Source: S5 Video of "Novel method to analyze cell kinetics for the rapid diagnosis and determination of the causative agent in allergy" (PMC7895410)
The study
The authors film human granulocyte-rich cells in a gradient of a test sample (patient serum, or supernatant of lymphocytes cultured with a candidate allergen) and measure cell velocity and distance, to ask whether this can serve as an allergy test.

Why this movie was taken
It belongs to a set of five comparing a positive control (supernatant of PHA-stimulated lymphocytes) with sera of four patients. Here the sample is serum from patient P6, who had pancytopenia and allergy-like symptoms of unknown cause at blood sampling. The filmed cells come from a volunteer without allergy. Single panel, transmitted light, no fluorescent marker. In the EZ-TAXIScan chamber, cells are loaded in the lower well and serum is added to the upper well; the observation area between them has a 250 µm gradient length and is 4 µm deep. Recording was every 2 min; the interval between the movie's 25 frames is not stated, and no clock or scale bar is printed.

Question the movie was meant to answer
How do the granulocyte-rich cells behave over time in a gradient of this patient's serum?

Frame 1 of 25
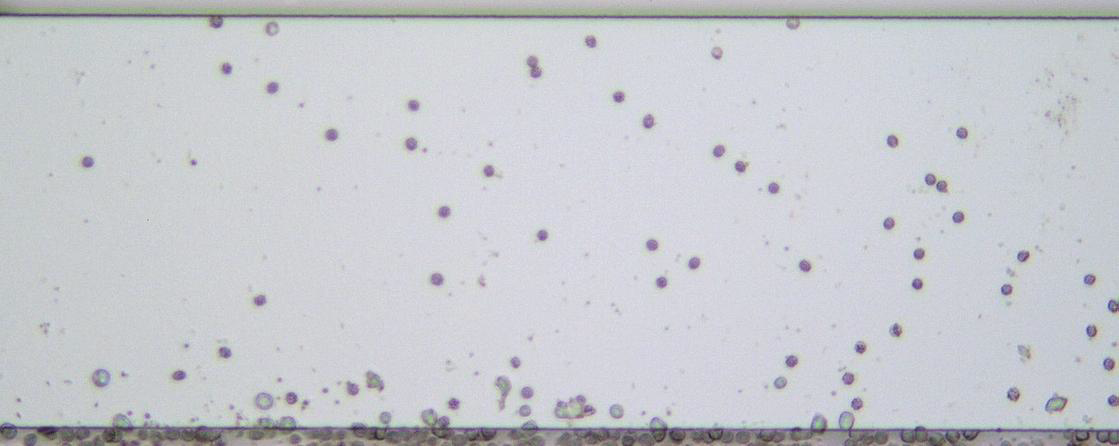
The system is a crowd of human granulocytes, mostly neutrophils with some eosinophils, waiting at the edge of a thin chamber whose far side holds serum from patient P6. Granulocytes read a chemoattractant gradient through G-protein-coupled receptors. Actin polymerisation pushes out a leading edge on the side with more ligand, while myosin II contracts the rear into a tail. Serum could supply complement fragments such as C5a, chemokines or lipid mediators, but which of these this sample contains is unknown. Because the donor has no allergy, the test asks what the serum itself does to healthy cells: whether they leave the well, how fast and how straight they crawl, and how far they get.

At this point recruitment has barely begun. Most cells are still packed along the loading edge, and only a few large, pale, flattened cells lie just beyond it. One has a broad body and narrow tail, so at least some granulocytes are already polarised, though a single frame cannot show direction of travel. The many small, dark, uniformly round cells scattered across the gap measure about 7 µm if the gap spans 250 µm; they are probably contaminating erythrocytes carried in during loading, and their position should not be read as migration.

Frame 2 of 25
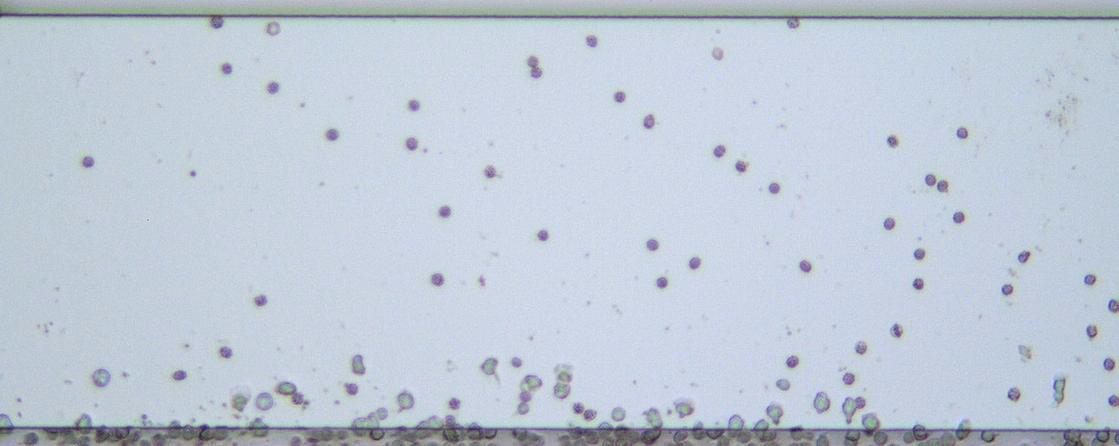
The granulocytes have started to leave the loading well and crawl into the gap, so at least some of the healthy donor's cells are motile in this serum gradient. More large, pale cells now lie just beyond the edge, several of them irregular or elongated. The tailed cell has probably advanced about 14 µm toward the serum side, with its thin tail trailing toward the well. That fits an actin-driven front with myosin II pulling in an adherent rear, and it now suggests a direction of travel for this cell.

The response is uneven: a round, pale cell near the left end of the well edge has stayed put, perhaps not yet polarised or not responsive. The small, dark, round cells have kept their positions, which supports their being passive erythrocytes and argues against bulk flow carrying the granulocytes. Because every cell starts on one side, this early spread could still be random motility rather than chemotaxis.

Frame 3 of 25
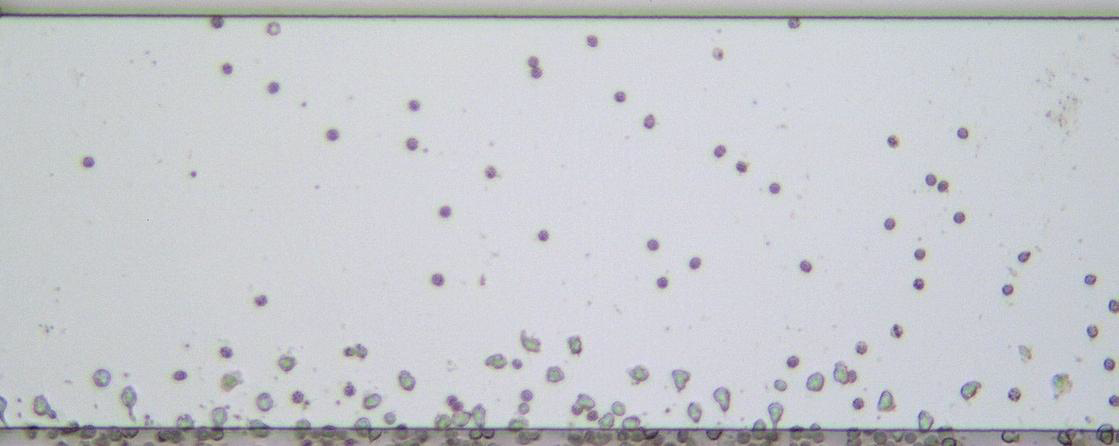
Recruitment is speeding up: the granulocytes keep leaving the well, and roughly twenty-five now occupy the near part of the gap, up from about fifteen. The leading cells have reached about 50 µm from the edge, compared with about 40 µm before. Many newcomers are pear-shaped, with the broad end toward the serum and the narrow end toward the well. This shared polarity suggests that receptor signalling is biasing actin assembly to the serum-facing side, so it favours chemotaxis over random spreading without proving it.

Steering is still imperfect. The tailed cell noted earlier has probably gained only a few micrometres and now lies sideways, its tail no longer pointing to the well, as if its front were being rebuilt in a new direction. A neighbour has probably advanced over 20 µm and extends a curved protrusion toward the serum. The round, pale cell near the left end still has not moved, and the erythrocytes out in the gap remain in place, so flow is not driving this advance.

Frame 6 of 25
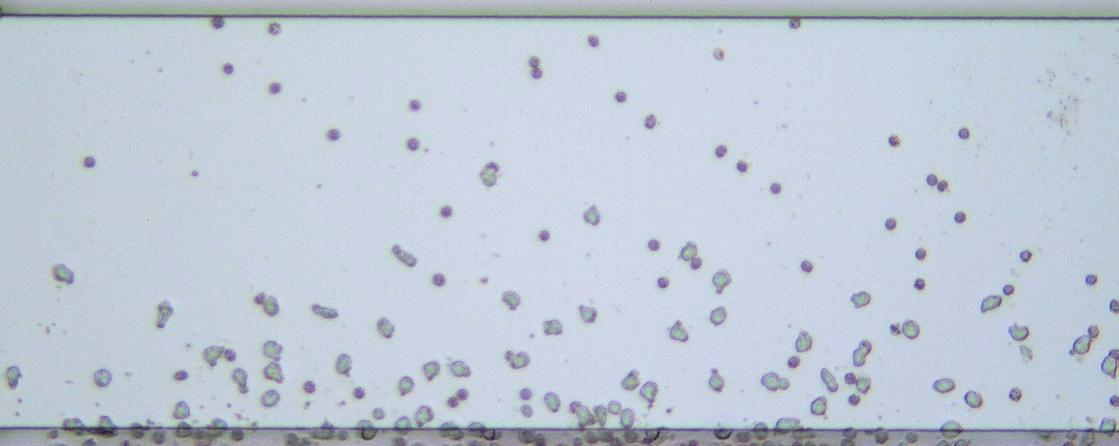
The granulocytes have moved from leaving the well to crossing the gap: about 45–50 are now in it, and the leading cell has gone from roughly 50 to 155 µm from the edge. It probably gained about 25 µm in the first frame step and 35–40 µm in each of the next two, with only a gentle bend in its path. That fits an actin front sustained by continuous adhesion turnover, although turns between frames would go unseen. If frames are 2 min apart, this is about 13–20 µm/min, close to the 18 µm/min average of healthy neutrophils in an fMLP gradient (PMC2912851). The interval is uncertain, though: the set's legend speaks of migration for up to 4 h, and 25 frames spread over 4 h would make it only about 3–4 µm/min.

Polarity is looser than I suggested earlier: some cells now point their narrow end toward the serum and others lie sideways, so many probably keep re-steering. The cells are widely spread, and the round cell near the left end still has not moved. Migrating granulocytes touch erythrocytes in the mid-gap and pass without carrying them along, so this is active crawling. Persistent random motility could still contribute to the spread.

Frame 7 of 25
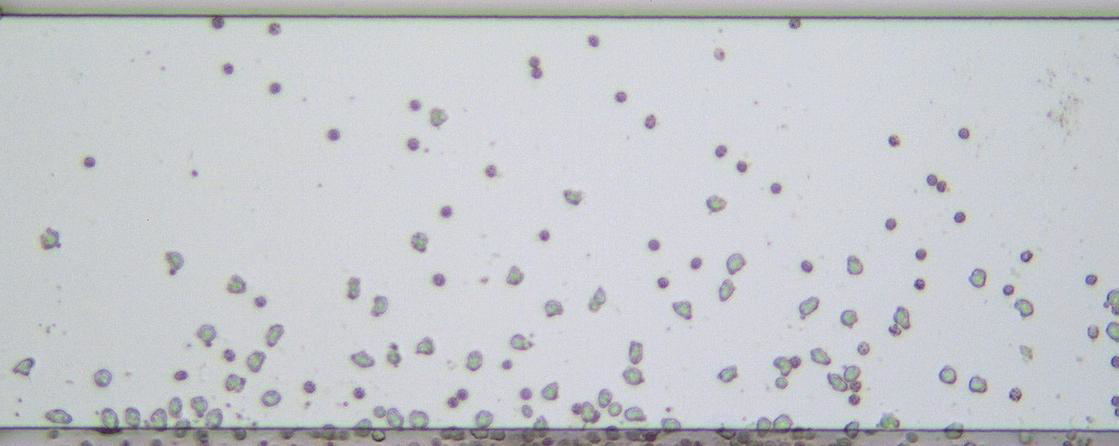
The granulocytes keep advancing toward the serum, and their fronts correct course as they go. The leading cell has crawled off the erythrocyte it was touching, leaving it in place, and is now about 190 µm from the well. It probably moved about 45 µm, its longest step yet, but veered some 40° off the gradient axis, so its path is less straight than before. Other cells gained mostly 5–20 µm, with a few moving about 25–35 µm, so speed varies widely.

Two elongated cells whose narrow, knobbed ends lay sideways or slightly toward the serum have probably moved away from those ends while still getting closer to the serum. Their knobs are therefore likely uropods, the myosin-contracted rears, and the cells were re-steering rather than retreating. Nearly all trackable cells moved serumward, which strengthens the case for chemotaxis, although crowding at the well could also bias movement outward.

More granulocytes are emerging from the well, so recruitment continues. Two round granulocytes near it have not moved, so the response remains uneven.

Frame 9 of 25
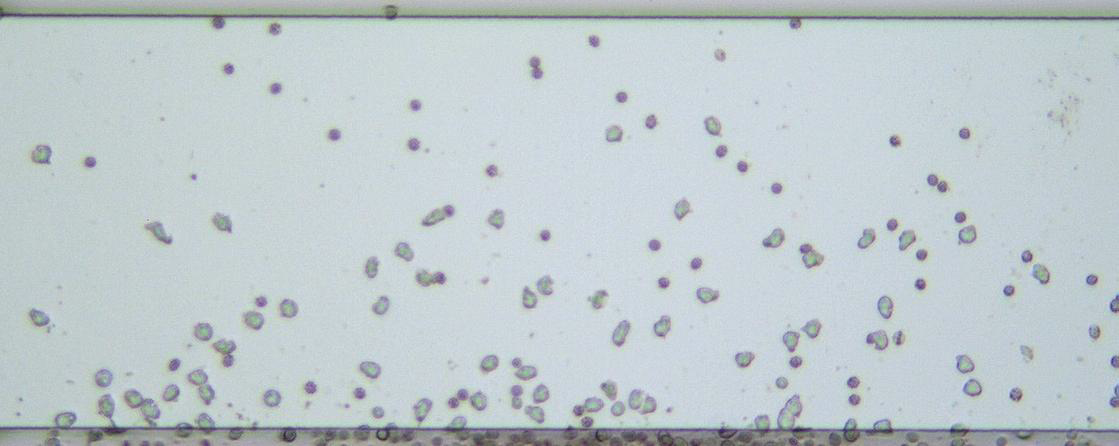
The fastest granulocyte has now crossed the gap, gaining about 40 and then 30 µm to reach the edge of the serum well. This shows that a healthy donor's cell can hold its polarity across all 250 µm, probably within about 16 min if frames are 2 min apart. The next rank is about 165–185 µm from the loading well. One of those cells probably went mostly sideways for about 30 µm, then turned almost straight toward the serum. A new actin front winning over the old one would produce that turn, which fits chemotaxis with frequent correction.

I said granulocytes do not carry erythrocytes along, but one has now probably pushed an erythrocyte about 10 µm serumward while touching it. Non-contacted neighbours stayed put, so the crawling cell, not flow, supplied the force.

The response remains graded: a far-left granulocyte gained about 50 µm, its neighbour only about 20, and the two round cells near the well nothing, perhaps reflecting different receptor sensitivity, adhesion or viability.

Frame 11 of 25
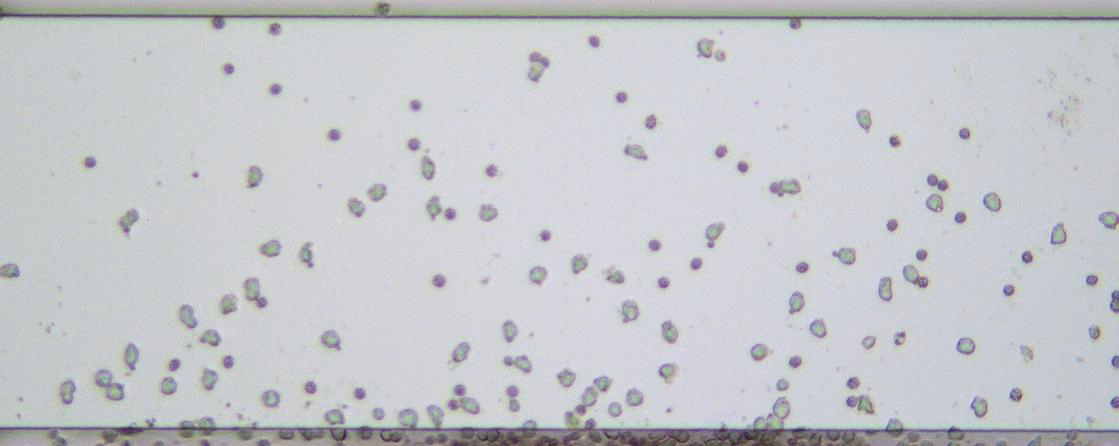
The second wave of granulocytes is now nearing the serum well, led by two cells about 230 and 220 µm from the loading edge, though neither has entered. Each probably crawled 25–35 µm per step and swung sideways on the way. Another probably held almost straight for 34 and then 38 µm, so front stability still differs between cells.

Steering still fails at times: at least two mid-gap cells probably moved sideways with a slight retreat before turning serumward. A weak or noisy receptor signal, or competition between actin fronts, could cause this.

Granulocytes have moved off two mid-gap erythrocytes and left them in place, while the leftward leader has nudged an erythrocyte pair out of line. The erythrocyte pushed about 10 µm serumward earlier is back within about 3 µm of its starting place, with the granulocyte now clear of it. That suggests it is lightly anchored to the chamber, so it springs back once released. A cell below another pair advanced only about 6 µm in the last step, perhaps obstructed.

The first cell across is now just inside the serum well and lingers there, where the gradient may flatten. More granulocytes are emerging, and the two round cells remain still.

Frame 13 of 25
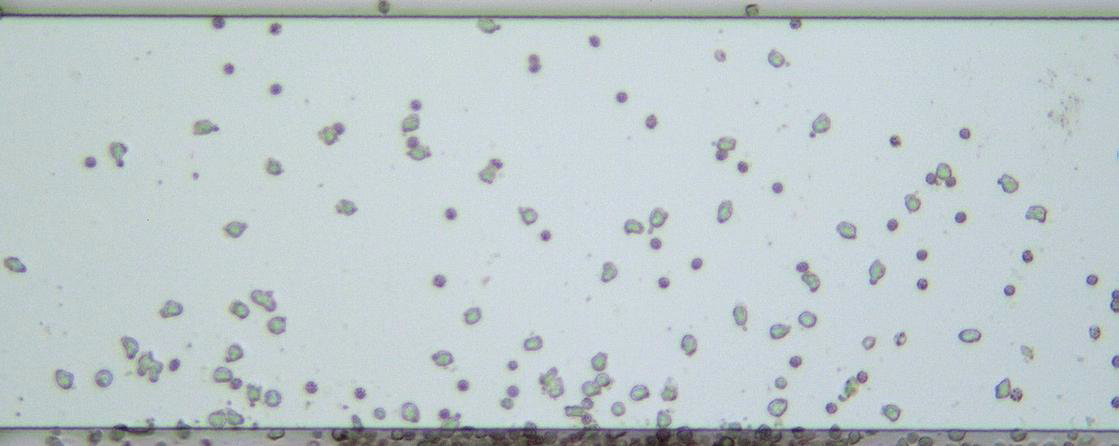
The second wave of granulocytes has now completed the crossing. One of its leaders has probably entered the serum well and then crawled about 20 µm along its edge, while the other slid off its erythrocyte pair, first mostly sideways, and is now at the edge. The displaced pair closed back up almost where it had been. The first cell across still lingers just inside the well. Lateral crawling at the border would fit a flatter gradient: the motor keeps running without a strong directional cue, though the edge could also guide the cell.

The granulocyte that seemed obstructed gained almost nothing, then advanced about 19 µm and wedged between the two erythrocytes, spreading them apart. This supports obstruction rather than loss of responsiveness.

Among the other cells the faster ones gain about 15–25 µm per step, often diagonally, but the typical gain is only about 5 µm. One probably ran over 50 µm sideways with little net gain and a far-left cell has stalled. Near the loading well, the round cells remain still and others barely move, so responders and laggards are separating further.

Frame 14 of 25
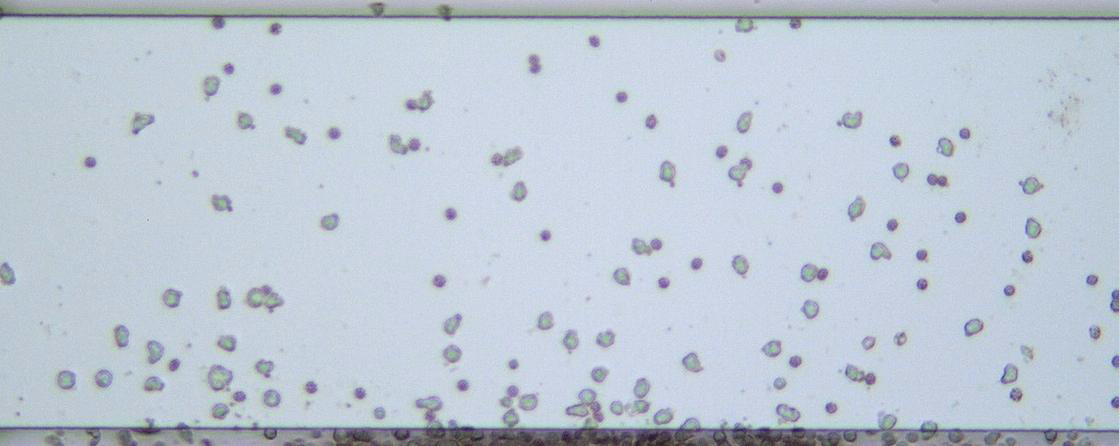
The granulocytes are still crossing and now spilling into the serum well: the cell at the border has probably crawled about 27 µm, mostly sideways, to get into it, and the next has moved about 28 µm diagonally, gaining about 21 µm, to reach the edge.

The cell wedged between two erythrocytes has broken free, advancing about 16 µm. The erythrocytes drew back together behind it, which fits a temporary obstruction by weakly anchored cells. Another granulocyte probably shoved an erythrocyte about 12 µm sideways while gaining only 5 µm, so part of its actin-driven push may have gone into clearing its path. Three leftward cells slid around erythrocytes, leaving them nearly in place.

Advance is uneven. Some mid-gap cells probably gained 25–30 µm with knobbed uropods trailing toward the loading well, whereas others went sideways and at least two slipped back about 8 µm. This fits a chemotactic bias that only partly restrains random turning. The round cells near the loading well remain still.

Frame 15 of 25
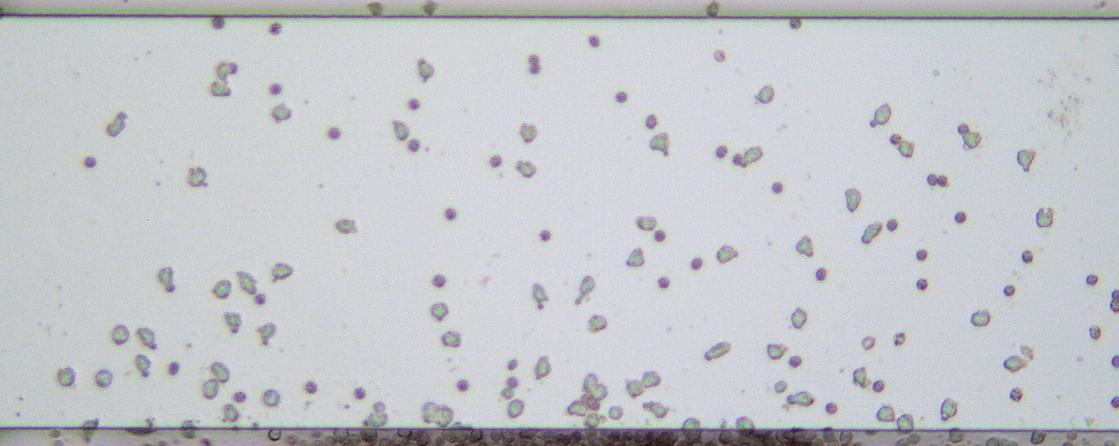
The granulocytes keep delivering cells to the serum well: the one waiting at its edge has now entered, probably moving about 22 µm, mostly sideways. Behind it, two cells are about 220 µm from the loading edge; one probably gained 19 µm after sliding off an erythrocyte that stayed put.

Most other granulocytes in the gap gained about 5–15 µm. Among the fastest, one probably gained about 30 µm and stretched into a narrow body with a stalked, knobbed uropod toward the loading well. A front outrunning release of the rear would produce that shape. Others moved sideways, and two lost a few micrometres, so steering remains noisy.

One erythrocyte touching a uropod probably shifted about 5 µm serumward as the granulocyte moved on, while untouched neighbours stayed still. I called these contacts pushes, but this looks like a short tow, probably by weak adhesion at the sticky rear.

The two round cells near the loading well are still motionless.

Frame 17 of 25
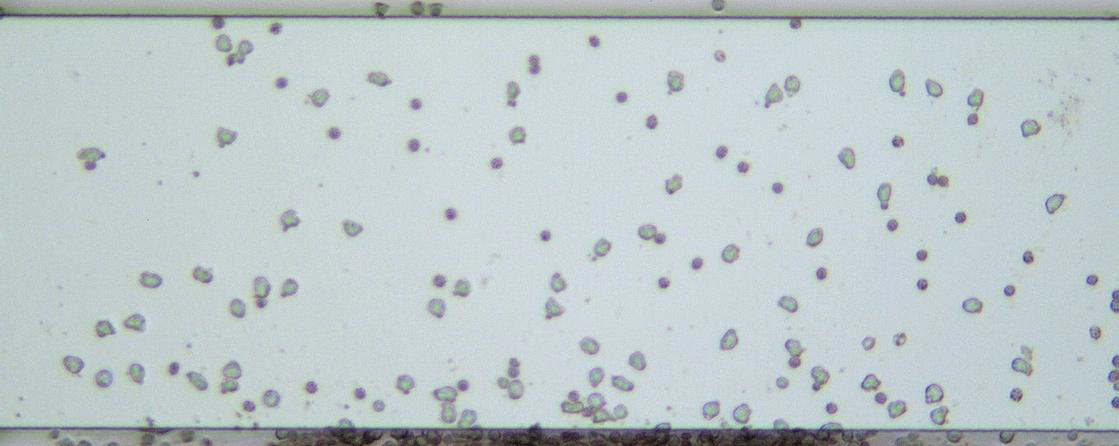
The granulocyte stream is still delivering cells to the serum well: a fifth has probably crossed into it after steps of about 17 and 20 µm. Several followers advanced about 25–45 µm over the interval, but two cells near the serum edge gained ground, then slipped back about 4 and 7 µm. A flatter gradient there could weaken steering.

A far-left cell probably reversed outright: its knobbed uropod faced the serum and it ended about 18 µm further from it, resting against an erythrocyte. Its front–rear axis therefore opposed the gradient for a time, so chemotaxis here remains a bias.

The cell that had trailed a stalked uropod became compact, then probably surged about 28 µm, as expected if the rear must detach and retract before the body moves freely.

Contact outcomes vary: one granulocyte nudged an erythrocyte about 5 µm and turned aside, another passed one without shifting it, and a third displaced one about 8 µm serumward, leaving it at its rear. The two round cells remain still.

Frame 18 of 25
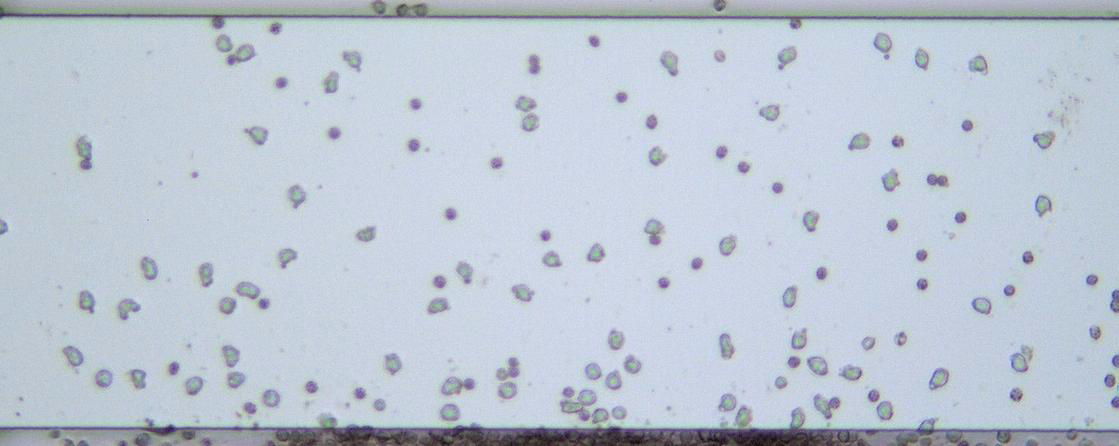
The granulocytes keep their serumward bias, though no further cell has entered the serum well in this step. Three neighbours approaching it probably gained 20–25 µm, while another cell probably lost about 7 µm at a similar depth. Of a close pair nearby, one advanced but the other ended at least 10 µm further back, though their identities could be exchanged. Two cells close to the well have scarcely moved, so arrest as well as sideways crawling occurs there.

One mid-gap granulocyte gained only about 9 µm as its knobbed rear disappeared and several short projections formed around its body. Competing actin fronts during re-steering would explain this. Another formed a rear knob while advancing about 10 µm.

An erythrocyte behind one advancing granulocyte was displaced about 5 µm away from the serum as the cell moved off, perhaps by its retracting rear; untouched neighbours stayed put. The far-left cell that reversed is still against its erythrocyte, and the two round cells remain still.

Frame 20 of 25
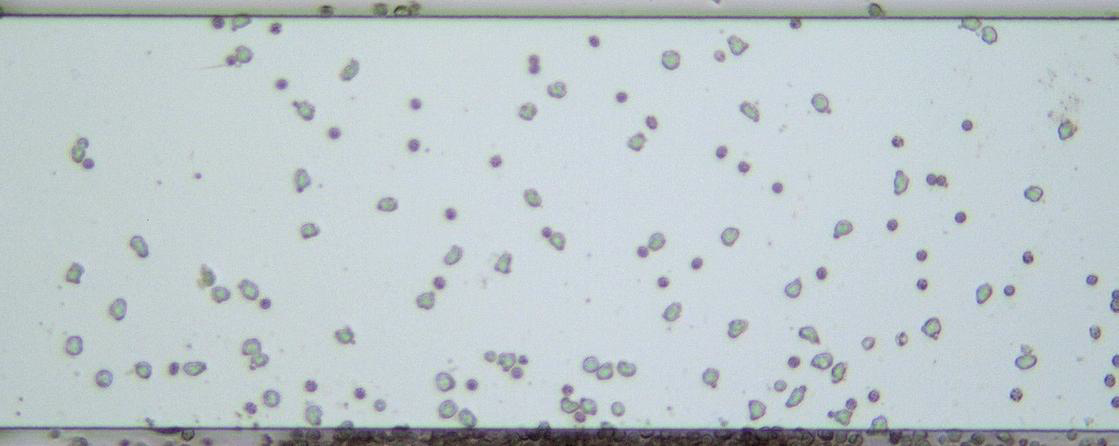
The granulocytes are still delivering cells to the serum well, but the crowd as a whole has slowed and many cells are losing ground they had just won. Typical serumward gain per step is now only about 3–5 µm, against roughly 10 µm around frames 5–10. Two more have probably entered, one after a single step of about 21 µm. A cell that had scarcely moved near the edge then surged about 16 µm to reach it, so its arrest was a pause.

At least four others advanced about 14–22 µm, then slipped back 8–16 µm. Among them, the far-left cell left its erythrocyte, then returned to it with a rear knob facing the serum. Repeated reversals suggest that actin fronts are being rebuilt under a weak directional cue. Because the slowdown affects mid-gap as well as leading cells, a gradient fading across the whole chamber, receptor desensitisation or tiring cells are all possible.

A mid-gap granulocyte probably displaced the erythrocyte at its rear about 10 µm toward the loading well, while untouched neighbours stayed put. Nearer that well, several granulocytes briefly clumped and then separated, so their contact was transient. The two round cells remain still.

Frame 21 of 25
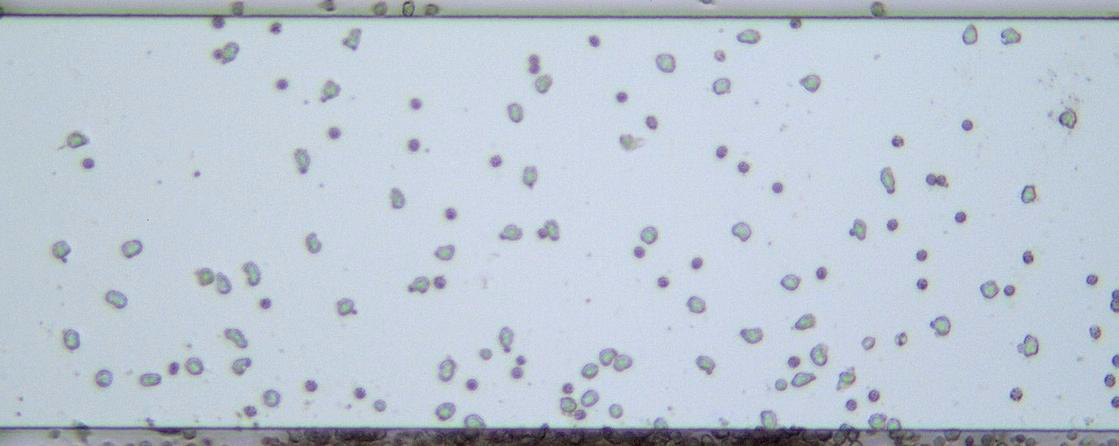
The granulocytes keep a serumward bias, and some that had been sideways or losing ground are re-orienting. One at the serum edge has probably entered the well. Behind it, several gained about 17–23 µm, including a mid-gap cell that went almost straight. Two others advanced about 12 µm with knobbed uropods trailing toward the loading well, as a stable front–rear axis would give. The far-left cell has left its erythrocyte again, gaining about 7 µm, so its return was also temporary.

Steering is still noisy. A mid-gap cell turned lengthwise yet slipped back about 8 µm, so alignment with the gradient does not ensure advance. Others went 10–15 µm mostly sideways, and a cell near the serum edge may have retreated about 7 µm. One granulocyte well into the gap has stopped and begun to fade, with a faint smear on one side; it may be spreading thin or losing its contents.

One granulocyte pressed its front against an erythrocyte without moving it, while another probably shoved one about 9 µm, mostly sideways. Near the loading well, a cell left its cluster, gaining about 14 µm. The two round cells remain still.

